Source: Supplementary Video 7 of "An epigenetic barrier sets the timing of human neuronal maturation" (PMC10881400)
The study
The authors grow cortical neurons and forebrain organoids from human pluripotent stem cells, briefly inhibit chromatin regulators at the progenitor stage, and test whether this affects how the neurons later mature.

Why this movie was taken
It is the vehicle control for the organoid experiment, to be compared with organoids briefly given an EZH2 inhibitor. The organoid, from the WA09 (H9) human embryonic stem cell line, received 0.04% DMSO from day 17 to day 25, was infected at day 45 with a lentivirus encoding the calcium sensor GCaMP6m (brighter when calcium rises), and was filmed intact and live at day 55 on a light-sheet microscope at 37 °C. No stimulus is described; the recording is of spontaneous activity. Single greyscale panel, one field of view, 31.3× effective magnification; no clock or scale bar in the frames seen. Recorded at 5 frames/s and played at 100 frames/s; 600 frames (about 2 min if all are separate time points).

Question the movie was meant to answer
In a control organoid, does GCaMP6m brightness change over time, and if so in which cells, by how much, how often, and separately or together?

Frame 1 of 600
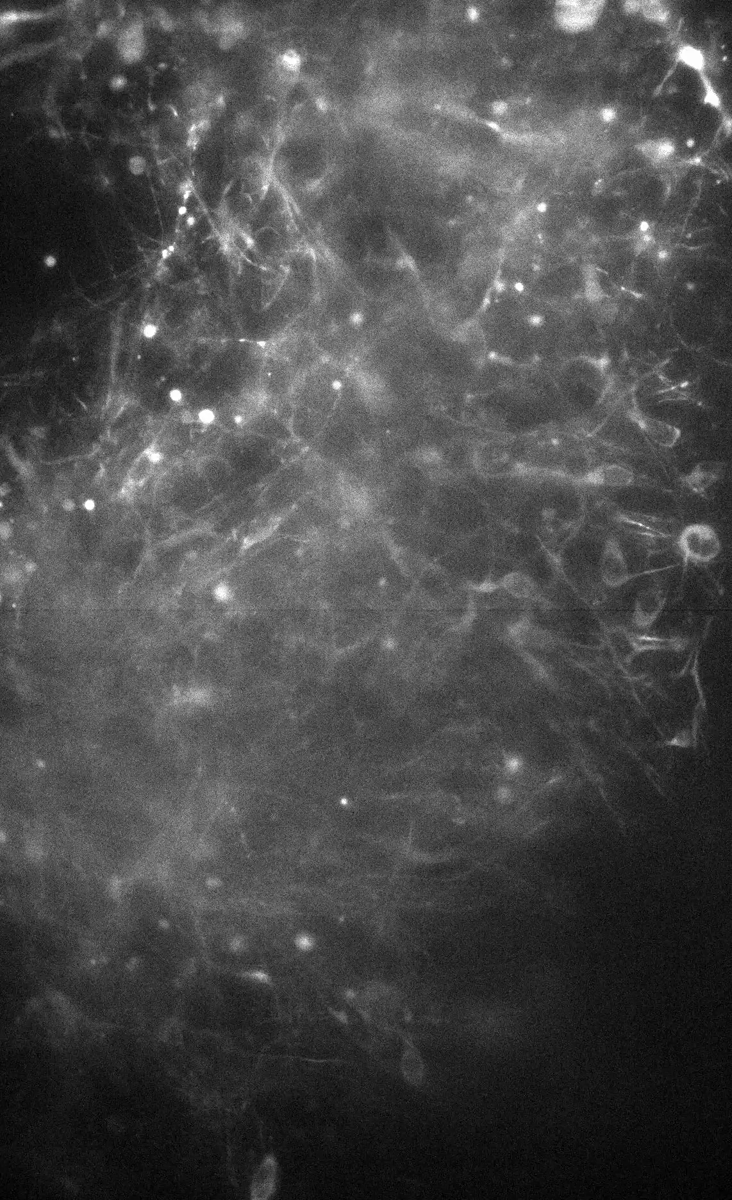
This control forebrain organoid is a young cortical tissue in which newborn neurons, and probably remaining radial glia and other progenitors, are extending processes and starting to connect. When a neuron fires, voltage-gated channels let calcium in; calcium-bound calmodulin in GCaMP6m then makes the sensor fluoresce more, and pumps and exchangers restore the resting level over roughly a second. Immature neurons can also show slower calcium rises from internal stores or depolarizing GABA, and progenitors can produce calcium waves, so a rise need not mean a spike.

EZH2 deposits the repressive mark H3K27me3. Here it was left uninhibited, so this tissue gives the baseline maturity against which treated organoids are judged.

Now the labelled cells form a loose network. Several oval somata near the organoid's edge have bright rims around darker centres, as expected for a sensor kept out of the nucleus, and some carry a tapering process. Fine and beaded neurites run between cells, while haze from out-of-focus cells fills the interior. The compact, intense spheres are probably dying cells, debris or swollen varicosities. Brightness here mixes sensor expression with calcium, so one frame cannot show which cells are active; only changes over time can.

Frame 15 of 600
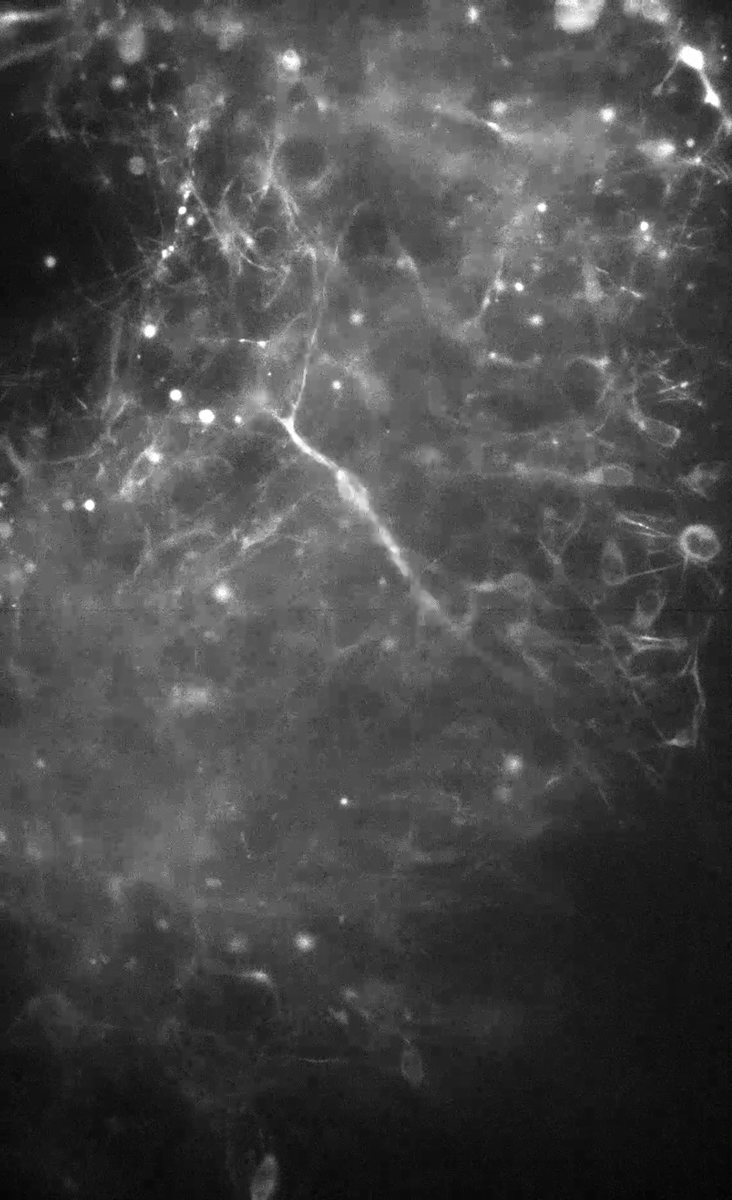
Two cells have raised their calcium, a small event and then a large one. From frame 8 a poorly resolved cell deep in the lower haze brightens, peaks near frame 11 and is already fading when one neuron fills with calcium. This neuron was almost lost in the haze through frame 13, but by frame 15 GCaMP6m lights its spindle-shaped soma, the thick process that forks into a long thin branch, and the tapering process at the opposite pole. The thin branch can be traced, faintly and with gaps, toward the organoid's upper margin. Soma, branch and tapering process all rise in the same frames, about 0.4 s or less if every frame is a separate time point.

With no wavefront between soma and processes, the best guess is a spike, or more likely a burst, that opened voltage-gated calcium channels throughout the cell. Release from internal stores usually spreads more slowly, but this sampling cannot exclude it. The long thin branch suits a young neuron's axon, though a radial glial cell with a long basal process remains possible.

Somata beside this neuron and at the organoid's edge show no comparable rise. The deep cell rose about six frames earlier and lies far away, so nothing links the two. Quiet labelled cells can evidently be nearly invisible at rest.

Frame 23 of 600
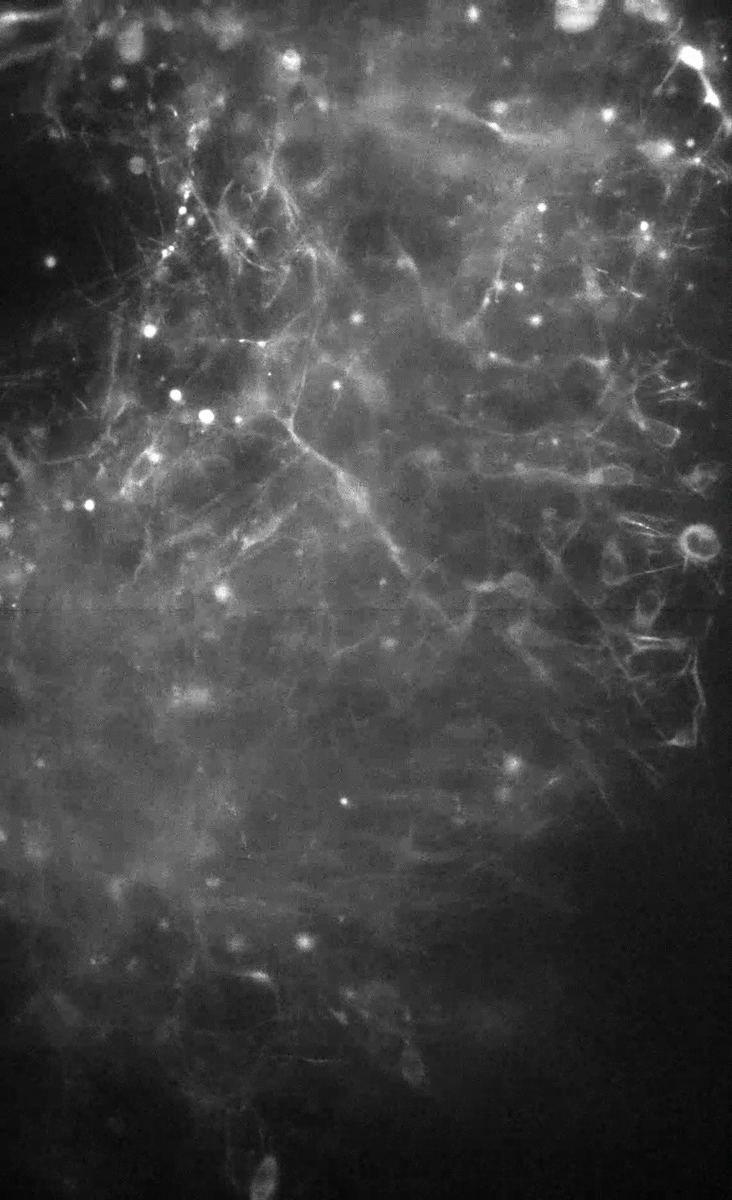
The neuron is now clearing the calcium it let in. Its GCaMP6m signal stays near peak through frame 16, then falls smoothly with no second rise, so the drive has probably ended and plasma-membrane pumps, sodium-calcium exchange and uptake into the endoplasmic reticulum now outpace entry. About half the rise is gone by frame 20 or 21. By frame 23 the soma and the thick process up to the fork are dim but still visible, about 1.6 s after frame 15, or less if frames are duplicated. The sensor's own slow calcium release stretches this tail.

The thin branch and the far end of the tapering process fade into the haze sooner than the soma. Fine processes have more membrane per volume and so probably clear calcium faster, though they also started dimmer.

The quick rise and single decay favour a brief burst over a slow store-driven wave, without proving it. The deep cell that rose earlier returns to near rest by about frame 21. No neighbour brightens in turn, including the hooked cell near the tapering end. Far away, a broad process that ends in a finely branched, growth-cone-like tip at the organoid's free edge brightens weakly by frame 23, too small and distant a change to suggest recruitment.

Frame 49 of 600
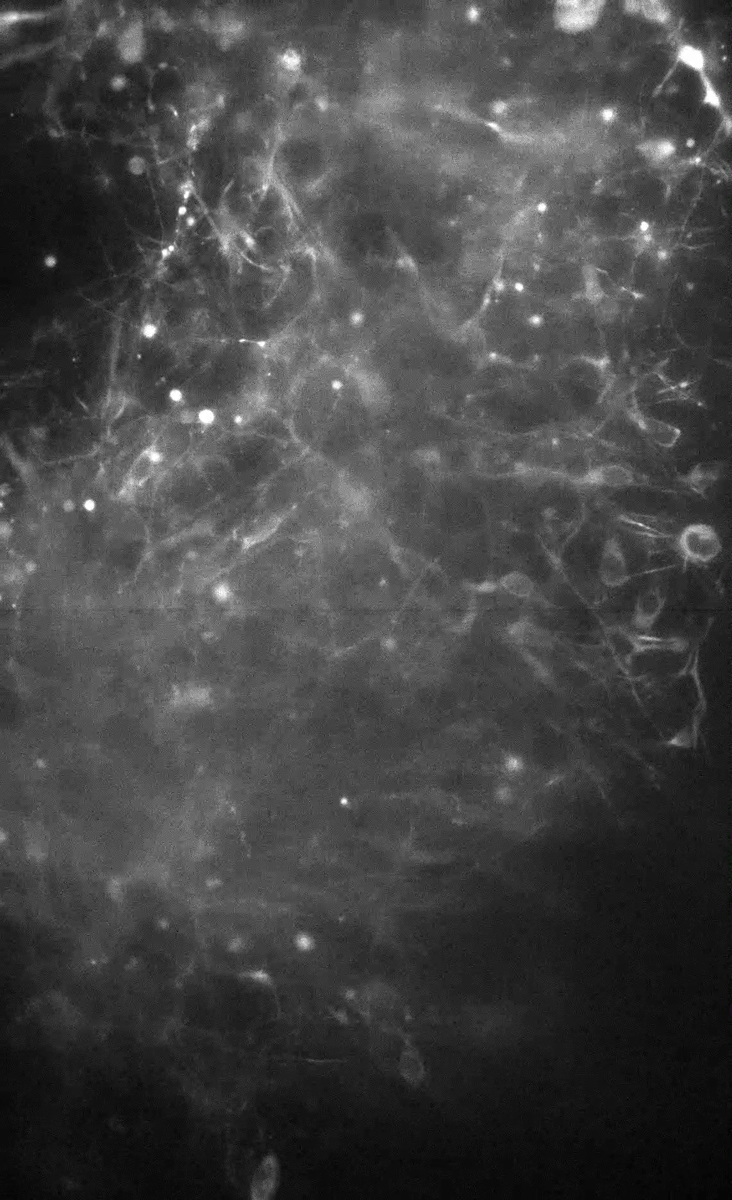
The neuron has finished clearing its calcium load and gone quiet. Its GCaMP6m signal keeps falling after frame 23 and is down to about a tenth of its rise by frame 33. By about frame 36 only a blurred soma and faint traces of the main processes remain, and these hardly change through frame 49, so they are probably resting sensor fluorescence. The fall from peak therefore took about 4 s, or nearer 2 s if frames are duplicated, longer than the rough one second I gave at the start. A burst with a large calcium load, the sensor's slow unbinding and perhaps immature extrusion would all lengthen it.

The cell does not fire again, so nothing here suggests rapid, repeated bursting.

The broad process with the branched tip also fades, reaching rest by about frame 40, so its weak rise looks like a real, separate calcium event. Somata near the organoid's edge look slightly crisper by frame 49 without a rise-and-decay; the tissue stays in register and this sharpness varies with image compression, so it says nothing about calcium. Activity so far is a few scattered cells, each on its own, although brief or weak spiking could go undetected in the haze.

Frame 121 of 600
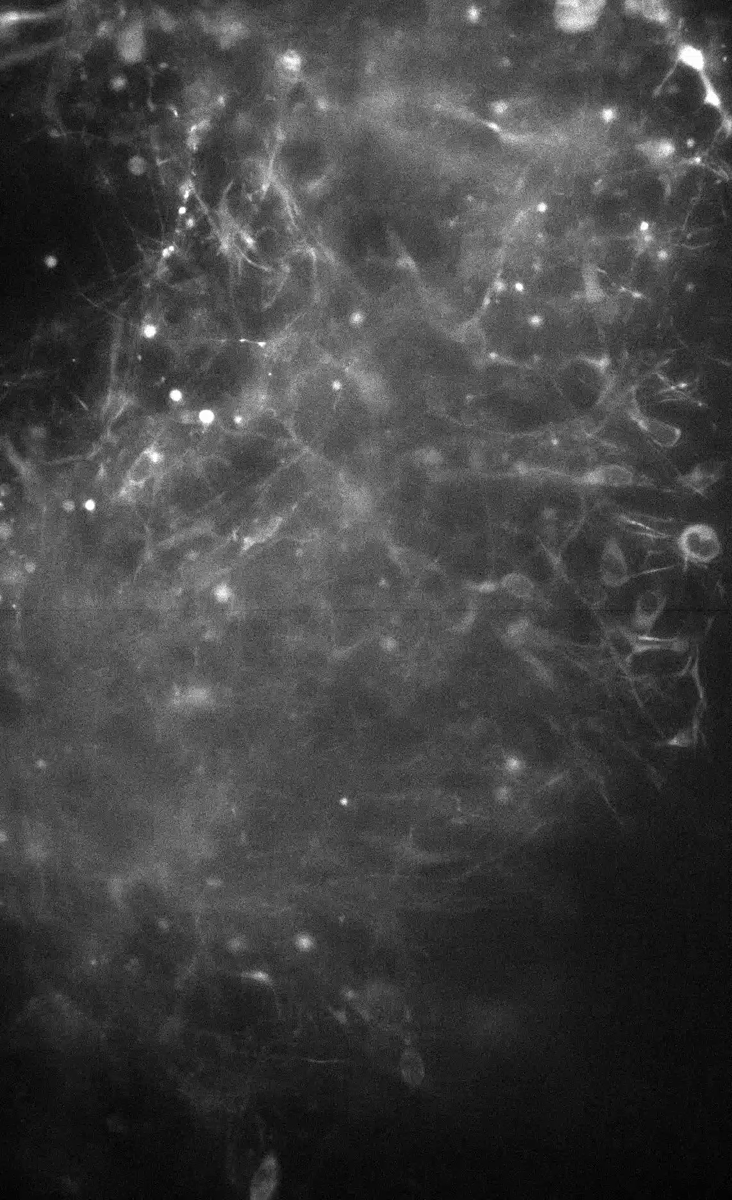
Two more cells now show clear calcium transients, while the neuron that fired first stays at rest. From frame 77 GCaMP6m lights a thin process that runs from beside an intense sphere to the organoid's upper margin; it peaks near frame 81 and is almost back to rest by 90. Four or five frames after it starts, a curved, arched cell near the lower margin rises within about three frames. It holds a plateau through frame 89 and falls to half by about 97, with a faint process running inward lit as well. It is near rest by about frame 112.

The fast onset suits spikes opening voltage-gated channels. The arched cell's plateau probably reflects several spikes in a row, or slower entry after the first, and the sensor cannot separate these.

The two cells lie at opposite ends of the field, so their near coincidence is as likely chance as shared input. No group of cells brightens together and no wave crosses the tissue between them.

The remaining labelled cells, including the edge somata and the soma at the foot of the beaded neurite, hold resting calcium. Such sparse, brief events fit young neurons with few effective synapses or little spontaneous drive, though low excitability is equally possible. The intense spheres show no transient, supporting debris or dying cells.

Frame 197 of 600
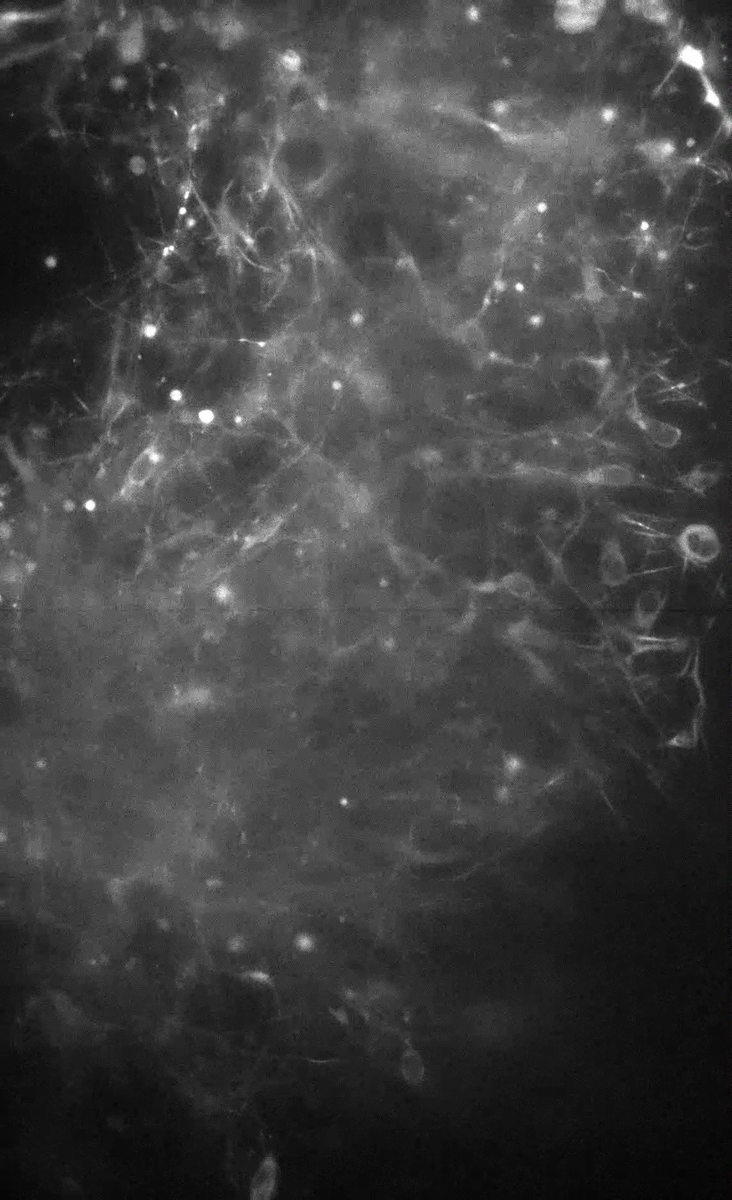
Two cells that fired earlier fire again, while the bipolar neuron stays silent. The broad process with the branched, growth-cone-like tip at the organoid's free edge raises its calcium from frame 126, peaks by 129 and is near rest by 150. The poorly resolved cell deep in the lower haze then rises from frame 180, peaks at 182 and falls to half by 186, nearly the same size and shape as its event at the start, about 170 frames earlier (roughly 34 s, or 17 s if frames are duplicated).

Repeating the same event after full recovery argues that both are living, excitable cells, and the fast rise again favours spikes opening voltage-gated channels. The deep cell recovers in about 10 frames, faster than the bipolar neuron, so it probably took in a smaller load or clears it faster. Calcium rises in a tip of this kind could help steer growth, as in other growing neurites, but the tip's movement is too small here to test that.

The two events are more than 50 frames apart and at different places, so they look independent. The arched cell, the edge somata and the bipolar neuron show no rise, and no slow wave of the kind progenitors can produce crosses the tissue. Sparse, uncoordinated firing still fits immature neurons, but the movie cannot separate weak synaptic drive from low excitability.

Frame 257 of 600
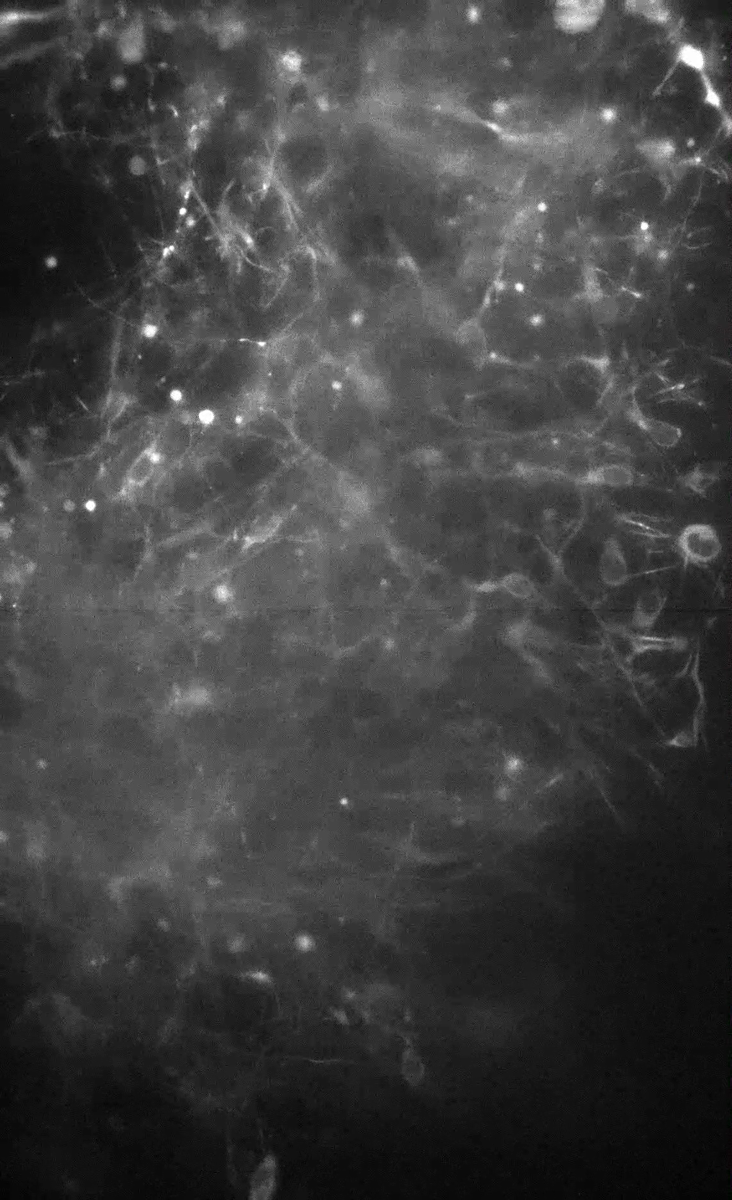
A slower calcium rise appears near the upper margin while the fast-firing cells rest. From about frame 232 a small bright spot there gains GCaMP6m signal over some 10 frames, peaks near 240 and falls to half by about 247. A hazier patch just below it climbs more gradually and peaks near frame 250, when the spot is already fading. The patch takes roughly 20 frames to peak, about 4 s, or 2 s if frames are duplicated, against one or two frames in the bipolar neuron.

Spot and patch could be two cells, or parts of one cell lying partly out of focus. A slow rise that reaches one part after the other fits release from internal stores, a progenitor or glial cell, or repeated weak firing summed by the sensor; the haze prevents a choice.

The bipolar neuron does not refill with calcium, and the edge somata, the arched cell and the soma at the foot of the beaded neurite keep their resting signal. No wave spreads from the slow pair to the cells around it.

So far the control has shown brief events in a handful of separate cells over about 51 s, or half that, with no clear coordination. Such sparse firing is compatible with immaturity, but one field cannot establish the organoid's overall rate.

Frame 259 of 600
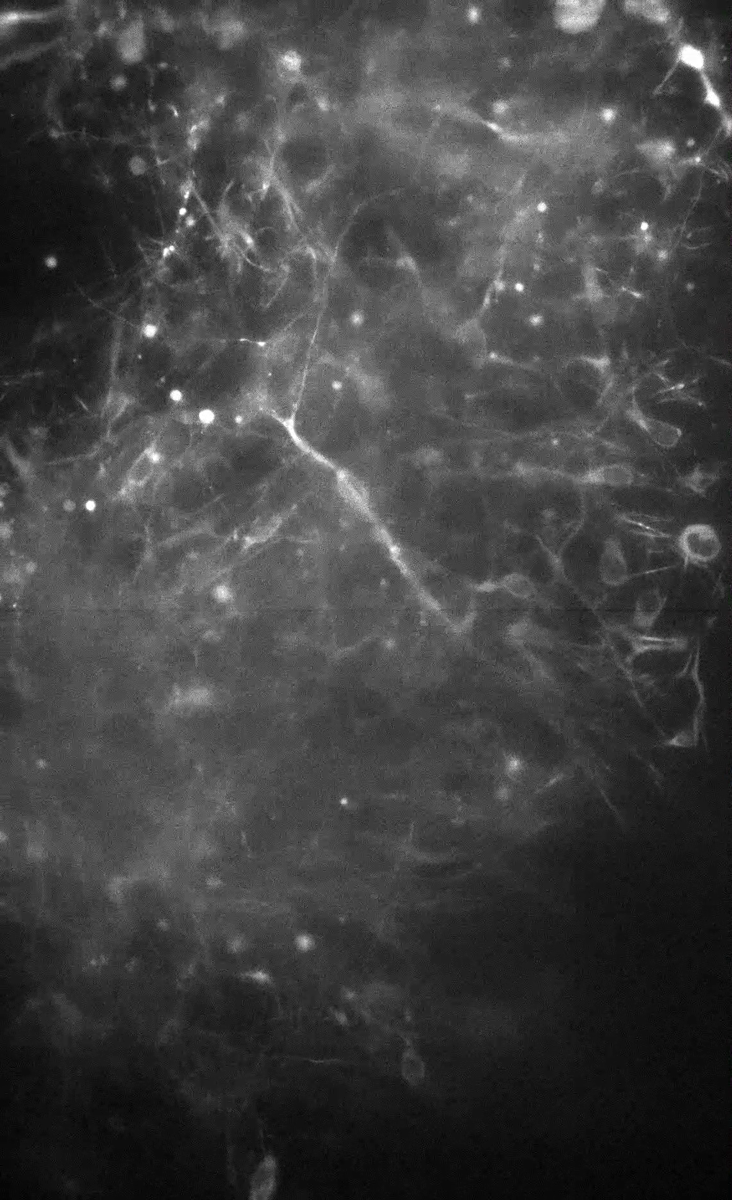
The neuron that fired near the start is firing again, after about 240 frames of apparent rest (roughly 49 s, or nearer 24 s if frames are duplicated). Its calcium is at rest in frame 257. One frame later, GCaMP6m already lights the soma, the thick process up to its fork and most of the opposite tapering process. By frame 259 these are brighter and the thin branch shows farther from the fork.

Calcium rising almost together along this length strengthens the case for a spike or burst opening voltage-gated channels throughout the cell. The later gain in the thin branch could be sensor lag or weaker signal there rather than spread. Firing again after full recovery argues against injury and shows that the cell remains excitable, but whether a rare synaptic input or its own membrane drives it is unknown.

The hooked cell, whose process lies near the tapering end, does not clearly brighten, nor do the edge somata, so activity again appears confined to one cell.

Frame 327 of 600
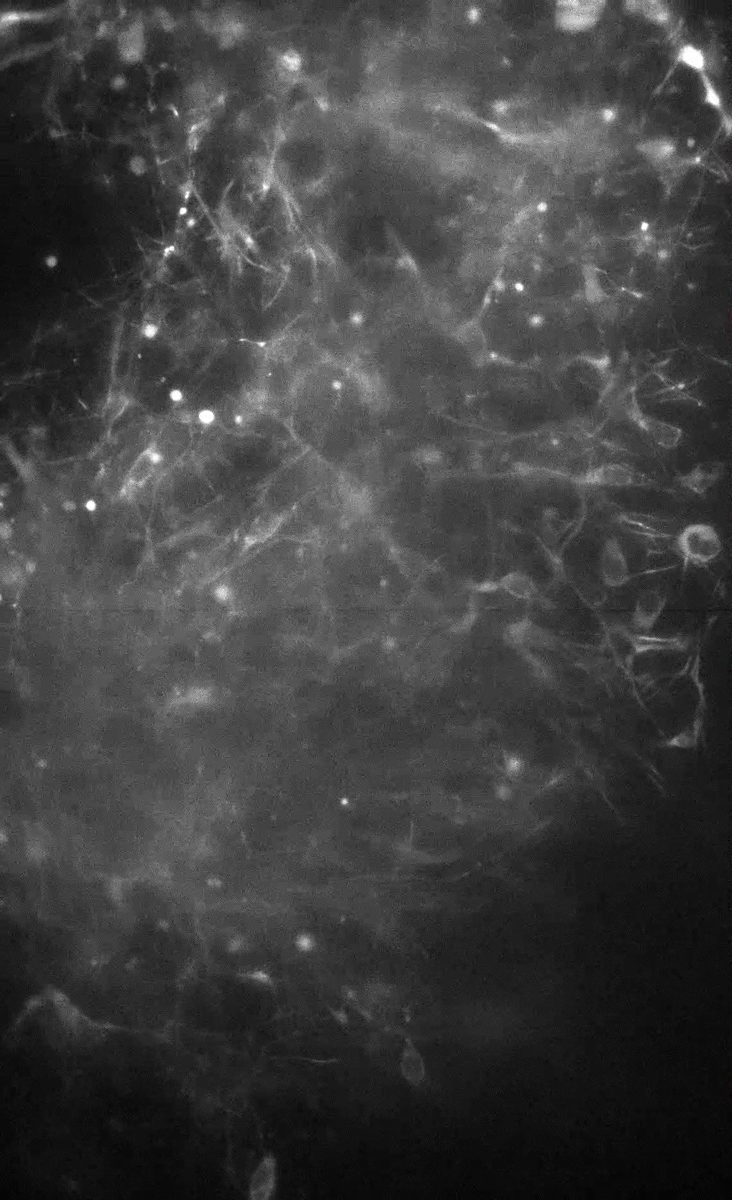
The arched cell near the lower margin has just fired twice in quick succession while the bipolar neuron recovers. Its calcium jumps from frame 302, peaks near 309 and falls most of the way back. It then jumps again at frame 324, peaking at 325 and still high at 327. The arched soma and a long process running inward light together both times. Two fast rises about 22 frames apart (roughly 4 s, or 2 s if frames are duplicated) point to repeated bursts rather than one slow, store-driven rise. This is the cell that fired around frame 82, so its activity comes irregularly, sometimes in pairs.

Before that, several hazy bodies at the organoid's upper margin raise calcium together from about frame 265, peak near 268 and take some 50 frames to fade. They start about seven frames after the bipolar neuron fires, too long for direct fast transmission, and did not follow its first event, so a causal link is doubtful. Near-simultaneous onset in adjacent bodies could mean parts of one cell, gap-junction coupling, which is common in embryonic cortex (PMC4877528), or shared input.

The bipolar neuron is down to about a tenth of its rise by frame 282, in line with its earlier recovery. Two small spots elsewhere brighten briefly around frame 293–295. Nothing spreads across the field.

